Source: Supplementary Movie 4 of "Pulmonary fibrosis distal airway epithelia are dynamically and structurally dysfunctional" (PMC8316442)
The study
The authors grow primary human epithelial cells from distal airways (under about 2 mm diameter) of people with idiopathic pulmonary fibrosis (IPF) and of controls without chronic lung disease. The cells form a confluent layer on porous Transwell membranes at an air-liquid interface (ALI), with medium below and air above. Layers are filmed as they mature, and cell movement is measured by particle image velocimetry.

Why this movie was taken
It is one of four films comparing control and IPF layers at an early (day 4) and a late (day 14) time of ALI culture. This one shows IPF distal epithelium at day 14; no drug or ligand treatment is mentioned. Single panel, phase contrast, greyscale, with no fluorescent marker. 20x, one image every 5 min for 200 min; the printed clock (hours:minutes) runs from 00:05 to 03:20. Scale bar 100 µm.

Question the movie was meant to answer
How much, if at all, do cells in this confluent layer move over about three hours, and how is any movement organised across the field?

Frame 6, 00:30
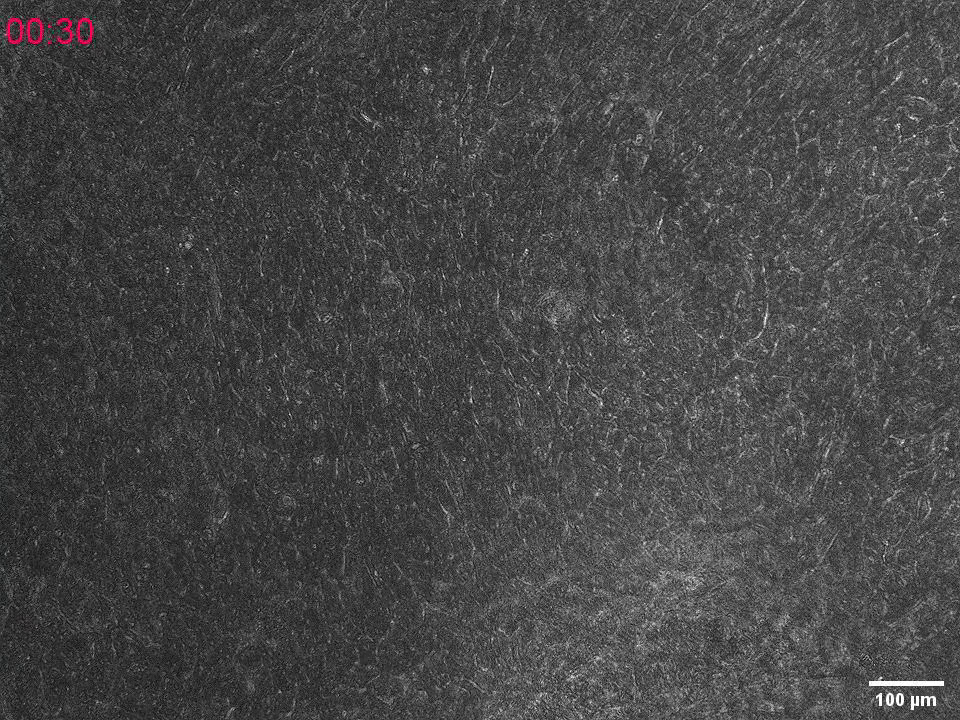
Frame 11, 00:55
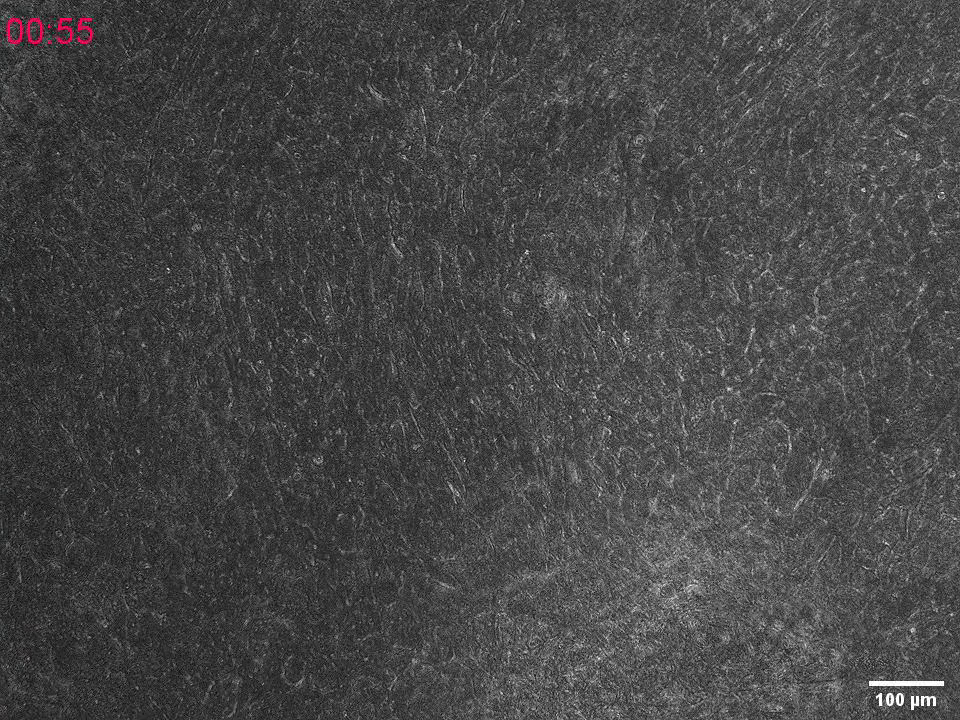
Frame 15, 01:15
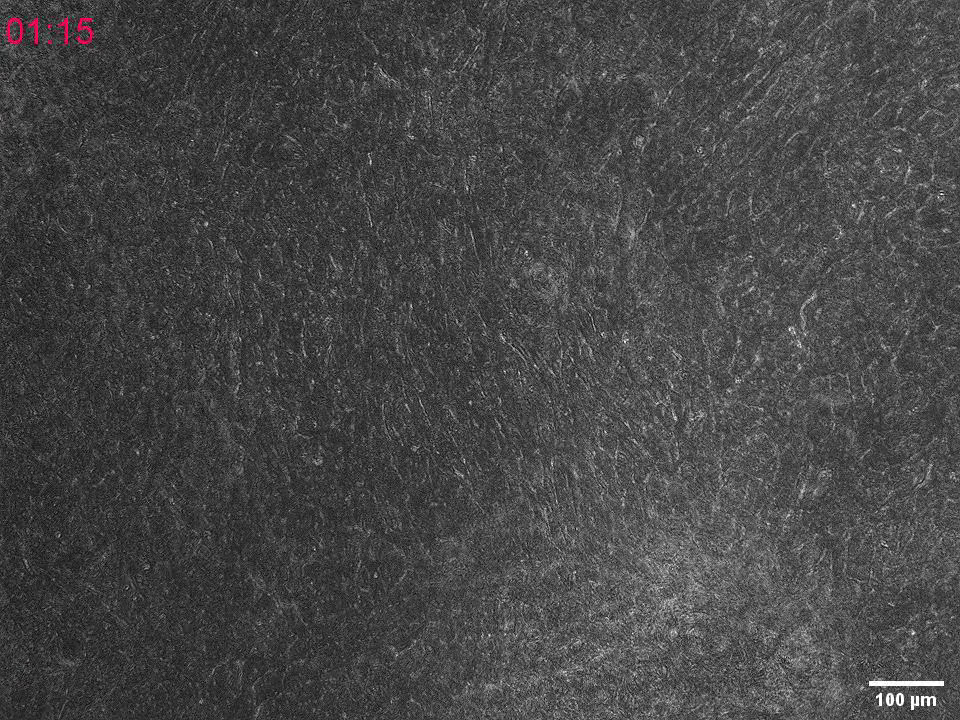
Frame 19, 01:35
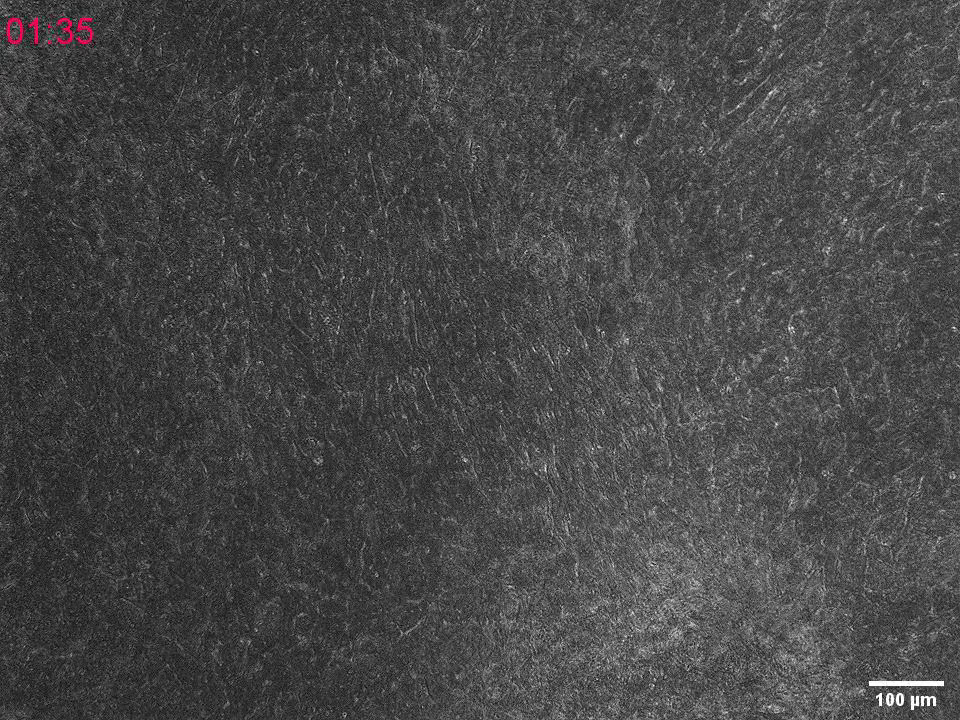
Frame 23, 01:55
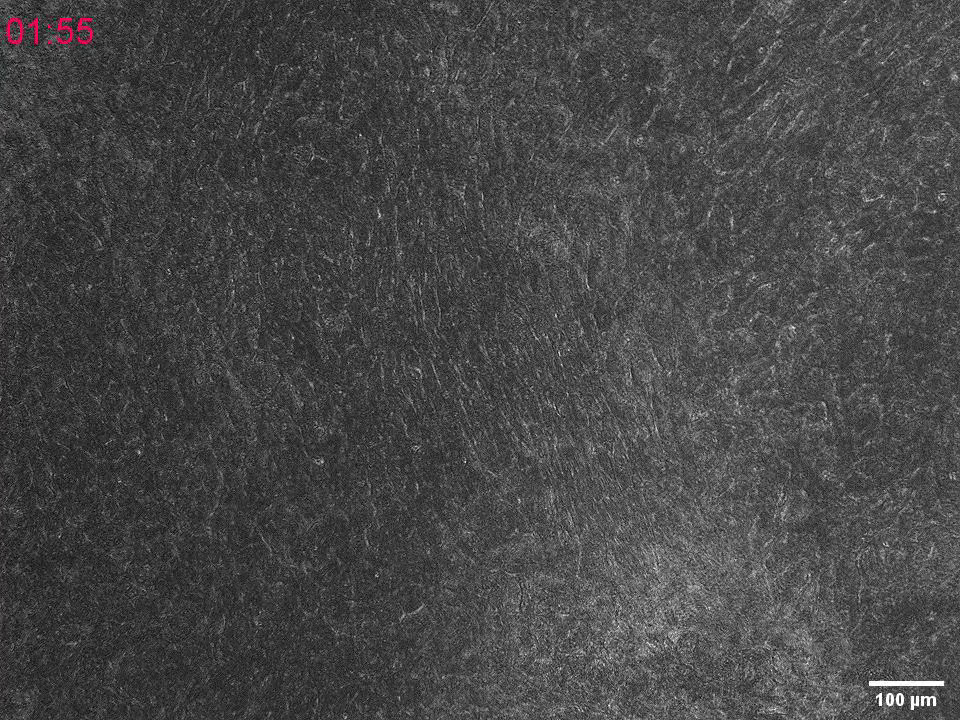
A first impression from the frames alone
The line of flow reversal advances into the right stream, against the local drift of the cells. The frames and my earlier measurements show two roughly opposing streams. The line where they cancel moves about 100 to 160 µm into the former right stream, while cells beside it drift the other way, toward the band. The boundary is therefore not simply carried by the tissue. Inference: cells reaching it switch direction, so a front of repolarisation or of mechanical recruitment spreads from cell to cell. Alternatively, the centre of a large swirl is moving through the layer. The background predicts motion or arrest, not a moving boundary between flow states.

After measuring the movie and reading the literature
Cells switch streams as a flow boundary advances
In one filmed sheet of diseased airway cells, the line between two nearly opposite streams moved into one of them over three hours, and patches of tissue beside it turned round and joined the other stream; why they turn was not tested.

The first reader saw a boundary between two cell streams advance into one of them, against the local drift of the cells. That is real, in one event in one field. A central band moves up while a right-hand stream moves down and left. The line of zero vertical motion moves right in 6 of 6 row bands, by 147-180 µm on the movie's bar in the upper four and 76-91 µm in the lower two. Tissue at the line drifts left in the upper four bands (7-33 µm/h, weakest at the top) and hardly at all below, so 'against the drift' holds for 4 of 6.

Membrane pores serve as fixed marks: the stage moved 1.8 pixels. PIV settings barely change the line, and a synthetic line was recovered.

The refuting test was to follow the tissue. Of 907 tracers moving down at frame 6, 268 end moving up; none goes the other way; a frozen flow gives 2. Unsmoothed patch tracking gives 30 of 88, none the other way. Tracers and patches overlap, so independent samples are few, perhaps ten, and these are not single cells. Still, the line is neither carried by tissue nor a steady swirl.

The inferred repolarisation front is only partly supported. Tissue does change direction, but gradually, mostly along an arc; some tracers nearly stop. In frames 7-22 the line carries two same-sense vortex centres with a saddle between them; all are lost after about frame 25. This resembles reversal by vortex-antivortex partner exchange in keratinocyte sheets. Against that reading, the line keeps advancing once they are gone. A cell-to-cell front is not excluded, but the tests it needs (polarity or force reporter, single-cell tracks) cannot be run here.

None of the four other movies opened repeats the event. The day-14 control is motionless and cannot test it. The day-4 control turns more on average than this field, so turning is not special to IPF. The 48 h IPF movie has sweeping direction changes, some against and some with the flow, without an opposing stream.

The paper reduces the flow to scalar measures and maps; no moving boundary appears in the text passages, Figs 1 and 3 or the supplement text read. Figs 2 and 4 and supplementary image pages were not opened.

A side finding: the Methods' pixel size and pore density suggest that the bar overstates distance about 1.8-fold, so the shift is probably 43-102 µm.

Verdict: true observation, known kind of flow reorganisation, cause untested.

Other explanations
1. A self-propagating front of repolarisation or mechanical recruitment. Needed tests: polarity or force reporter, single-cell tracks, junction or myosin perturbation; none can be run on these data. For: the line moves against tissue drift in 4 of 6 bands; turning is one-way (268 to 0); it continues after the vortices are gone. Against: turning takes about 1-2 h per tracer, no sharp front. About 20%; it may be the cell-level cause of the best explanation.

2. Steady swirl that tissue circulates through. Against: frozen field gives 2 reversals instead of 268 (only the frame-7 field was frozen); the line itself moves. About 2%.

3. A swirl centre translating through the layer. For: the upper centre moves up-right. Against: topology changes; the lower line moves half as fast and continues after the centre is lost. About 8%.

4. Boundary carried by tissue. Against: tracers on the line drift left or stay within about 14 px while the line moves right 68-110 px. Rejected.

5. Stage drift or PIV bias. Against: checks. Rejected, although pores do pull naive PIV to zero (a check against).

6. Right stream dying away. Against: 48-73 bar-µm/h at the two right-stream sites through frame 35; the former stream tissue gains upward speed. Rejected as a whole explanation.

4-6 and others together about 5%.

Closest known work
Nearest, opened: PMC11023523. HaCaT keratinocyte sheets: strings of same-spin +1 and -1 velocity defects along regions of uniform vorticity; partner switching and annihilation reverse migration direction. Same: centre-saddle-centre string on a shear line, loss of a pair, collective reversal. Differs: serum-activated keratinocytes, millimetre scale; here partner switching was not shown and the line also advances after the defects are gone. Left as new: unstimulated primary IPF airway layer at ALI, and a line shown to advance counter to tissue drift with one-way transfer between streams (in one event).

PMC9120158 (opened): antiparallel endothelial streams on grooves, stream positions relatively constant; cells can reverse spontaneously.

PMC4109844 (opened): backward-moving directionality waves from a wound edge; here no edge is seen in the field.

PMC7542457 (opened): unjammed primary bronchial cells move in packs and swirls; no moving boundary in the passages read.

PMC7075903 and PMC5990758 (openings only): swirl-like correlations in an active-matter model; velocity waves behind a moving front.

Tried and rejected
Naive PIV: pores lock vectors to zero; fixed by subtracting the time-average. Stage drift, PIV settings, passive transport and frozen swirl, decay of the right stream: rejected. Cell-axis orientation as predictor of the new direction: suggestive along reversing tracers, but coherence is low and the upper reversal zone goes the other way (axis 57 to 36 degrees while flow turns to 96); dropped. Vortex-pair annihilation as the sole driver: dropped, the line advances after it. Movie 8 as a repeat: no opposing stream and mixed sweep directions, so only related.

